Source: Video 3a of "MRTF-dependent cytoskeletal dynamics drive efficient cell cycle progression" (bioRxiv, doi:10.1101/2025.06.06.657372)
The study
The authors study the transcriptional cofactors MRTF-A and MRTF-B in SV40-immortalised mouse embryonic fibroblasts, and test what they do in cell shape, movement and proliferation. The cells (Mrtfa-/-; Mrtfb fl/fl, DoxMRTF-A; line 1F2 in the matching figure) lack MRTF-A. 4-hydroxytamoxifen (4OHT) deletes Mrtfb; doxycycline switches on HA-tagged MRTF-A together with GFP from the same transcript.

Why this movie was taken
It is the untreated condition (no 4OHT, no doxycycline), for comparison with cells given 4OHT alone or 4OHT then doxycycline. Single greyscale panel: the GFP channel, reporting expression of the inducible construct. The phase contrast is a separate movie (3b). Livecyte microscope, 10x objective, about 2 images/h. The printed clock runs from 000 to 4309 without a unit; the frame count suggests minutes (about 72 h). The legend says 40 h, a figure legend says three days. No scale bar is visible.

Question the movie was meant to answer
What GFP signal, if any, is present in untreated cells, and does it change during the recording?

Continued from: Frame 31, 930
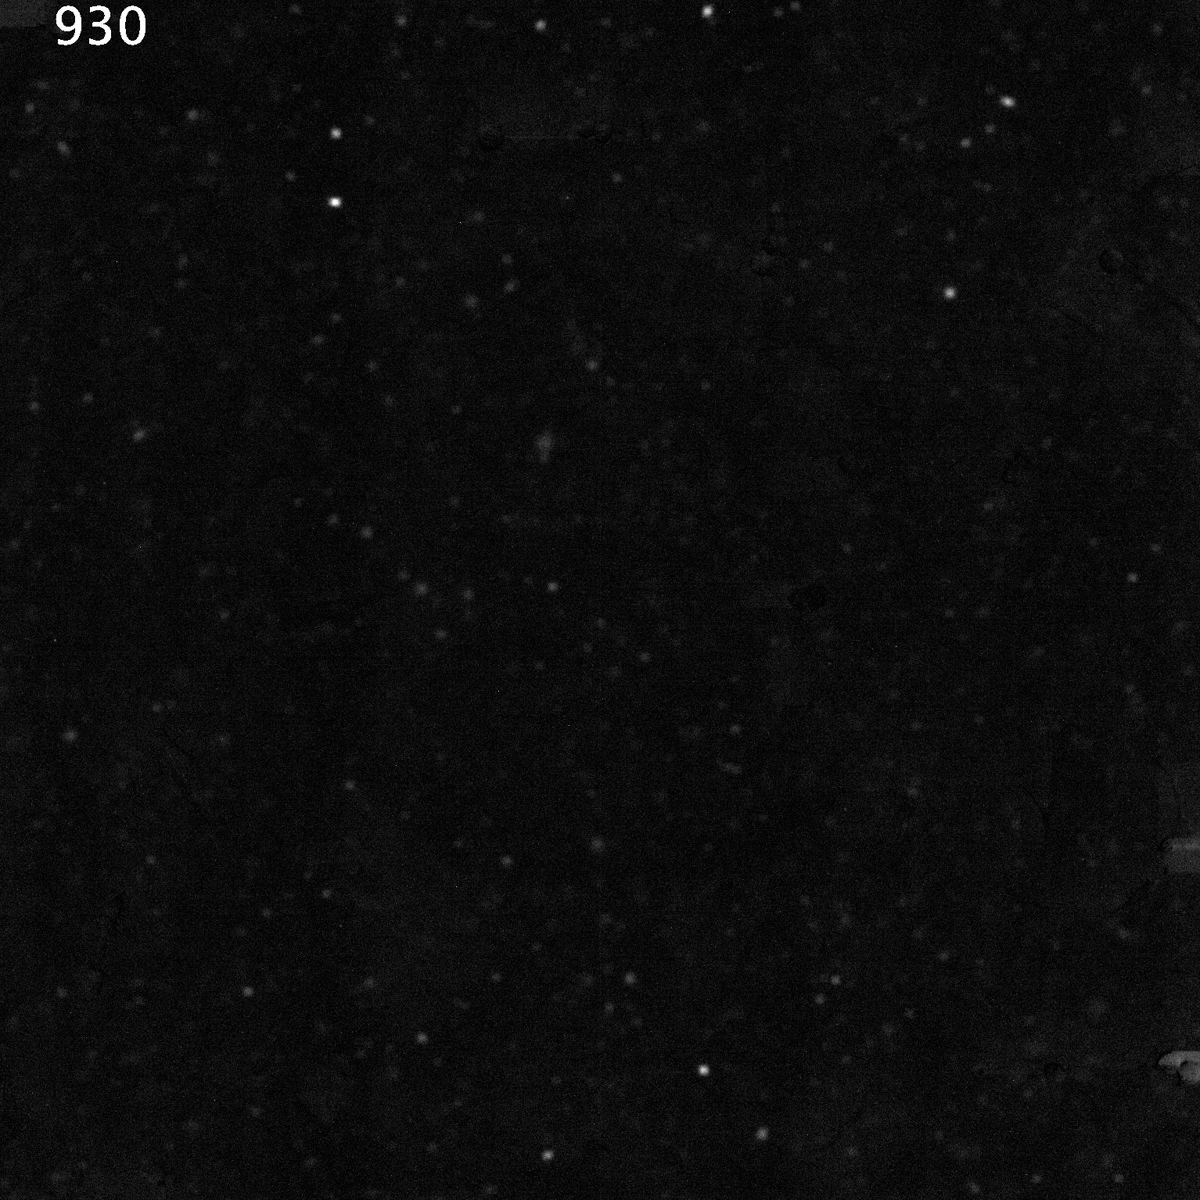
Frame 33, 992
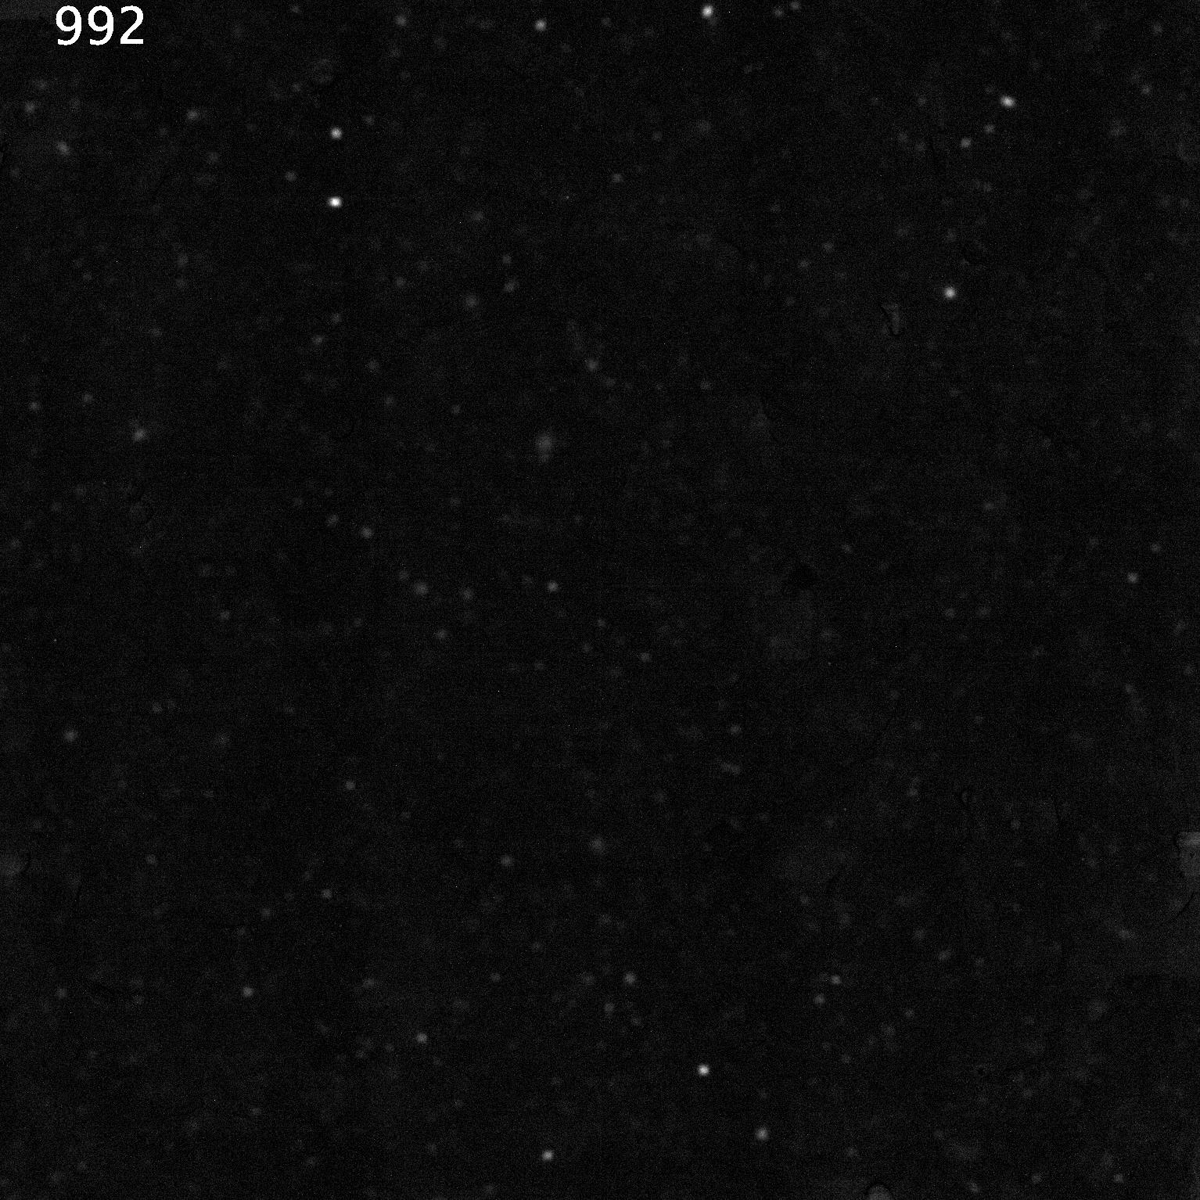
The fibroblasts still keep the inducible construct silent at about 16.5 hours: no cell body fills with GFP. One of the two streaks at the field edge disappears within half an hour, just when the dividing pair beside it flattens in phase contrast. The other persists in altered form beside a small refractile body that also persists. Standard GFP lasts many hours in cells, and the daughters have not left, so the streak depended on the cell's rounded shape and not on promoter activity.

The irregular clump left by the unequal pair stays compact and shifts slightly past the fixed spots. Phase contrast shows two or more refractile lumps sitting against a moving spread cell, so a dying or poorly attached cell carried by its neighbour fits well. It has stayed rounded for over two hours, while the dividing cells in this field respread within about an hour, which argues against mitosis. Other rounded outlines vanish within half an hour; several of these are daughters flattening. None shows detectable GFP.

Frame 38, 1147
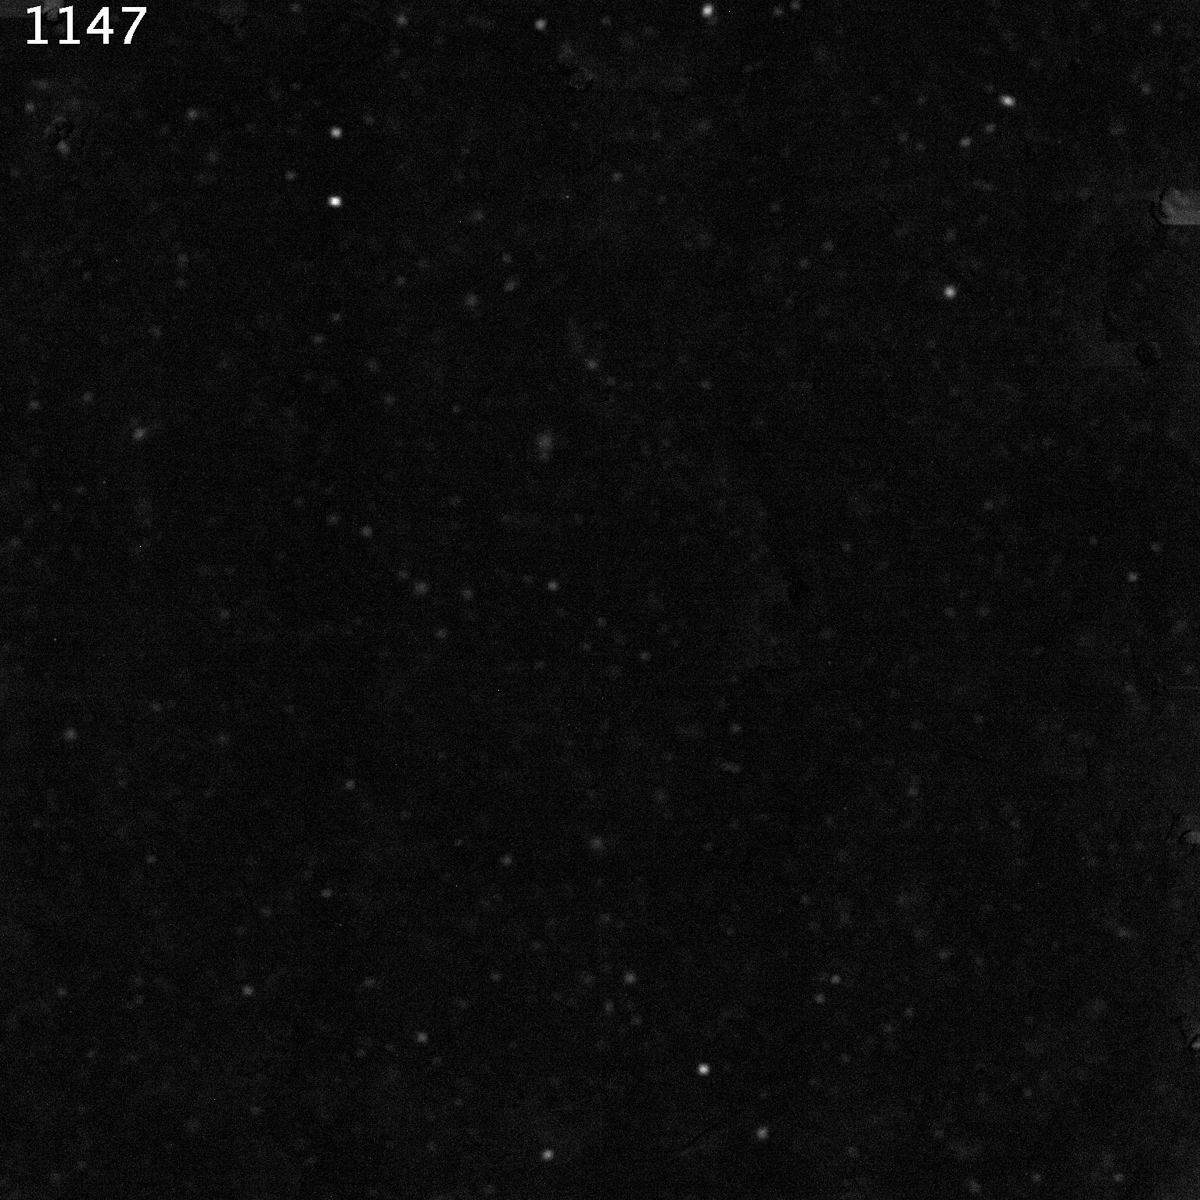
The fibroblasts still keep the inducible construct silent at about 19 hours, and one division can be followed at the field edge. A long thin cell outline gives way half an hour later to a ring at nearly the same place; phase contrast shows an elongated cell there, then a smooth round one, then a touching pair. The cell has pulled in its long processes, rounded and split. The bright block that appears now lies beside that pair, growing from a thin level line and ending in straight borders outside the cells, so it is probably a processing effect and not GFP. A second rounded cell has just appeared nearby. No cell body fills with GFP; the fixed spots stay put but have dimmed by about a tenth, which suggests a slow loss of illumination or sensitivity.

The compact clump followed earlier looks fainter and narrower here, but phase contrast still shows refractile rounded lumps that have not spread. Its fading in this channel therefore reports weaker outlines, not recovery, and a dying or poorly attached cell remains the best reading.

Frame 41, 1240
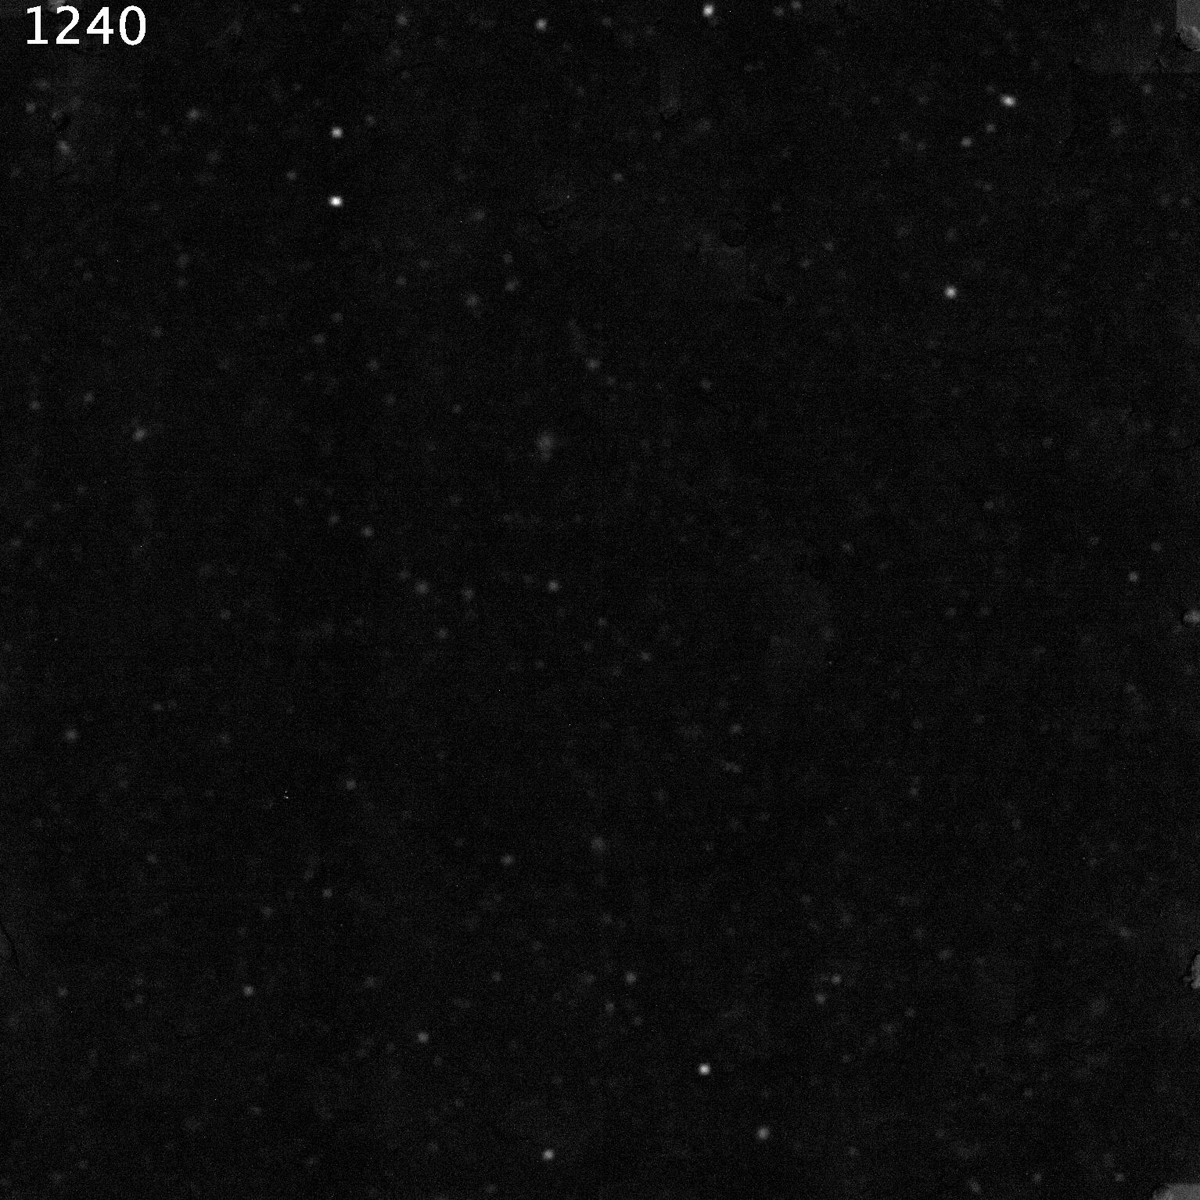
The fibroblasts still keep the inducible construct silent at about 20.5 hours while they multiply: phase contrast shows roughly 130 cells, about three times the starting number. The rounded body that had just appeared near the edge becomes a touching pair of similar size at 1178, and half an hour later neither outline is visible because the daughters have flattened. This is mitosis and rapid respreading, so cells without Mrtfa proliferate, as MRTF-B should allow.

The block at the field edge fades within half an hour as the other dividing pair respreads. Similar glows then appear along the border, one of them over a rounded cell that has just become a pair. Stable GFP would remain in the flattened daughters, so shape-dependent processing is the better explanation. No cell body inside the field fills with GFP.

The dark clump farther into the field creeps slightly and fades, but in phase contrast it is still refractile, with small fragments, so it is not slowly flattening; dying or loosely attached cells fit best.

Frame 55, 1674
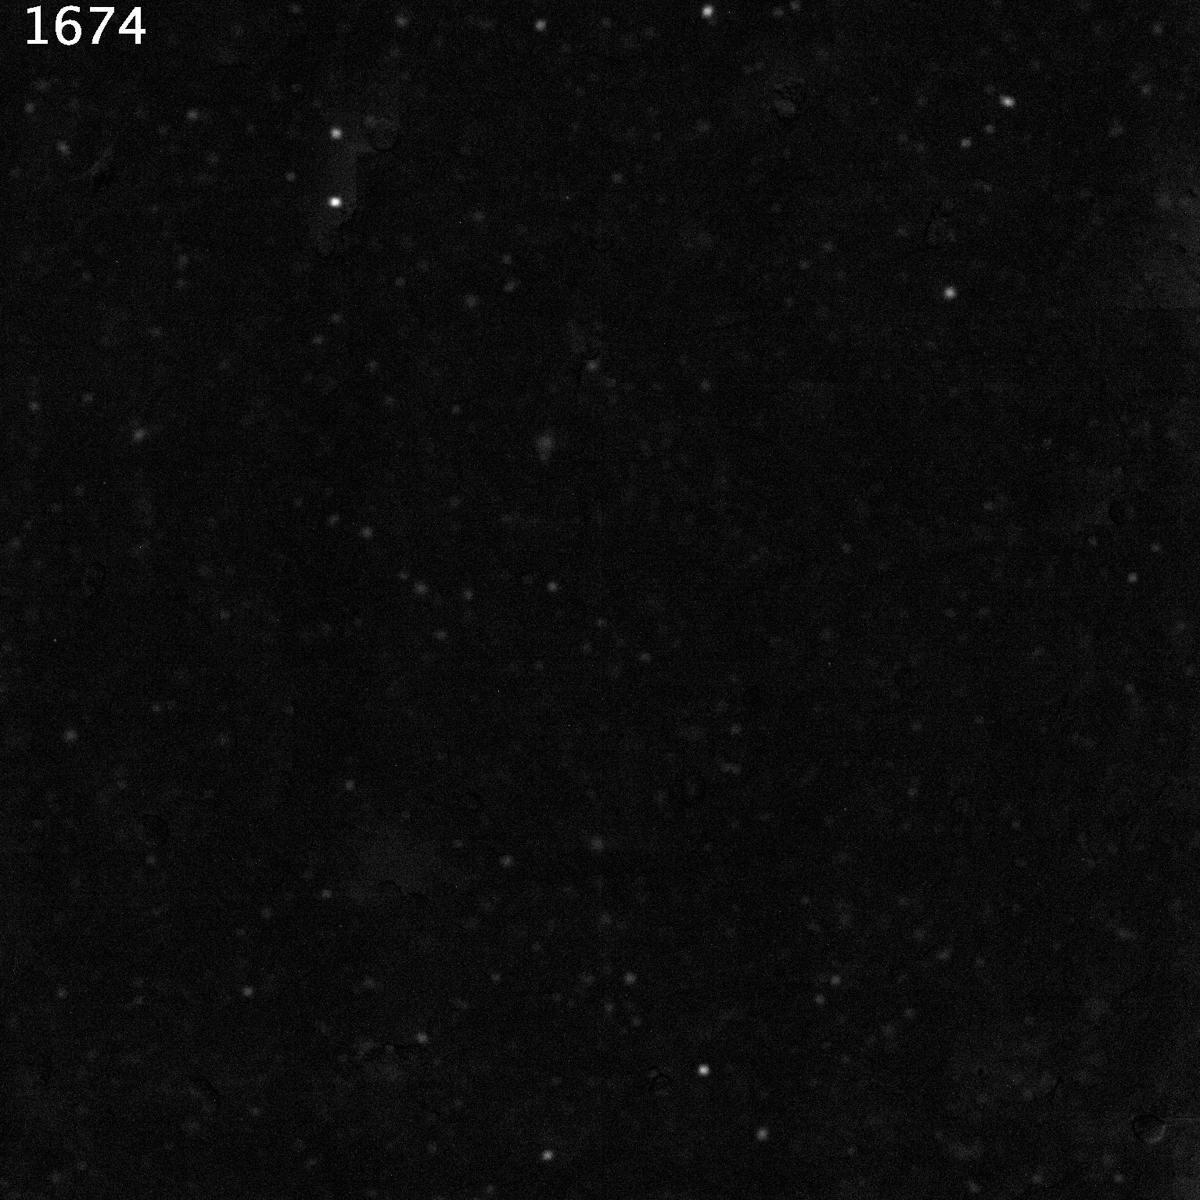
The fibroblasts still keep the inducible construct silent at about 28 hours, and division has become more frequent. Dark rounded bodies lie at about ten scattered places, more than before, and phase contrast agrees: it shows nearly thirty refractile bodies, against about ten at the last time point, and at least nineteen round cells splitting into pairs during this interval. A growing population, now about 155 cells by a rough count, explains much of this, although some bodies are irregular clumps with fragments, probably dying cells.

No cell body fills with GFP. The pale block by two bright fixed spots lies between a smooth rounded cell and an irregular clump and has straight sides, while the spots themselves do not brighten. A similar level bar between two rounded bodies well inside the field vanished within an hour. Such glows need no field border, so they are probably processing effects around refractile cells. The fixed spots have dimmed by about 15% since the start, so a slow shared loss of signal must be kept in mind when judging weak leak.

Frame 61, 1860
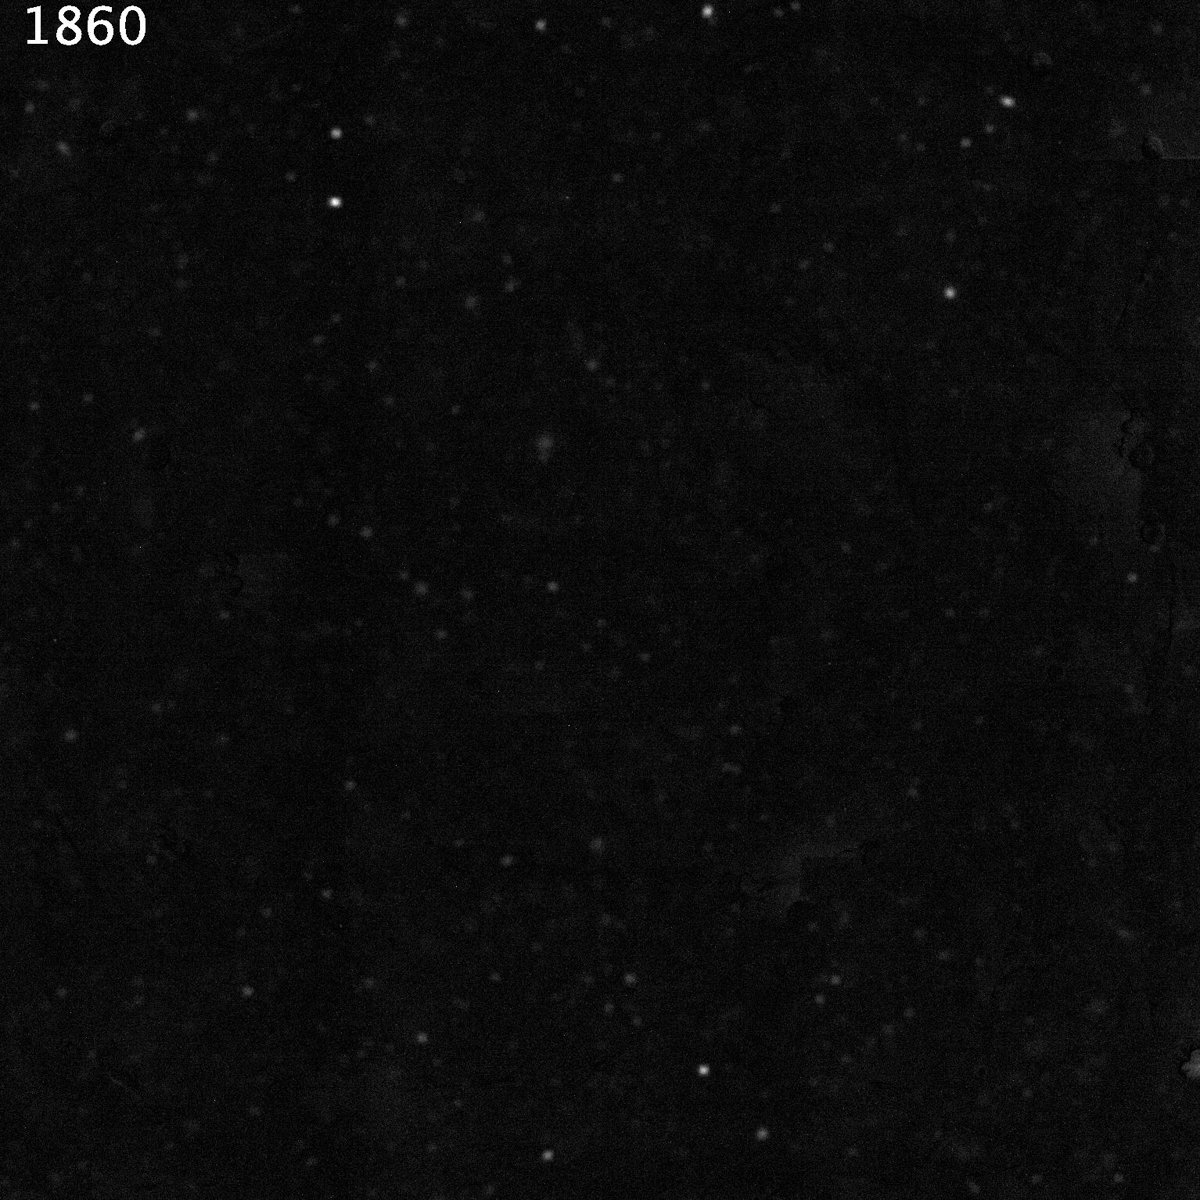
The fibroblasts still keep the inducible construct silent at about 31 hours, and several more divide. The rounded cell beside the pale block split half an hour after the last time point and its daughters flattened; the block vanished with them, while the two fixed spots were unaffected. This ties the glow to a rounded cell, not to the promoter. Another faint patch recurs for about an hour and a half but changes shape and has a straight side, so processing remains likelier than leak. A border glow in the last two images covers a rounded cell cut off by the edge.

Rounded bodies are again scattered but mostly elsewhere, as expected when each cell rounds only briefly. Near a fixed bright spot, an irregular body lingers for about an hour and disappears. Phase contrast shows a collapsing cell, then three refractile bodies, then two, then only spread cells, so this was temporary rounding, probably mitosis, possibly an abnormal or double one. A touching group newly appears near the edge; in phase contrast it is a lobed refractile group beside a smooth round cell. No cell body fills with GFP.

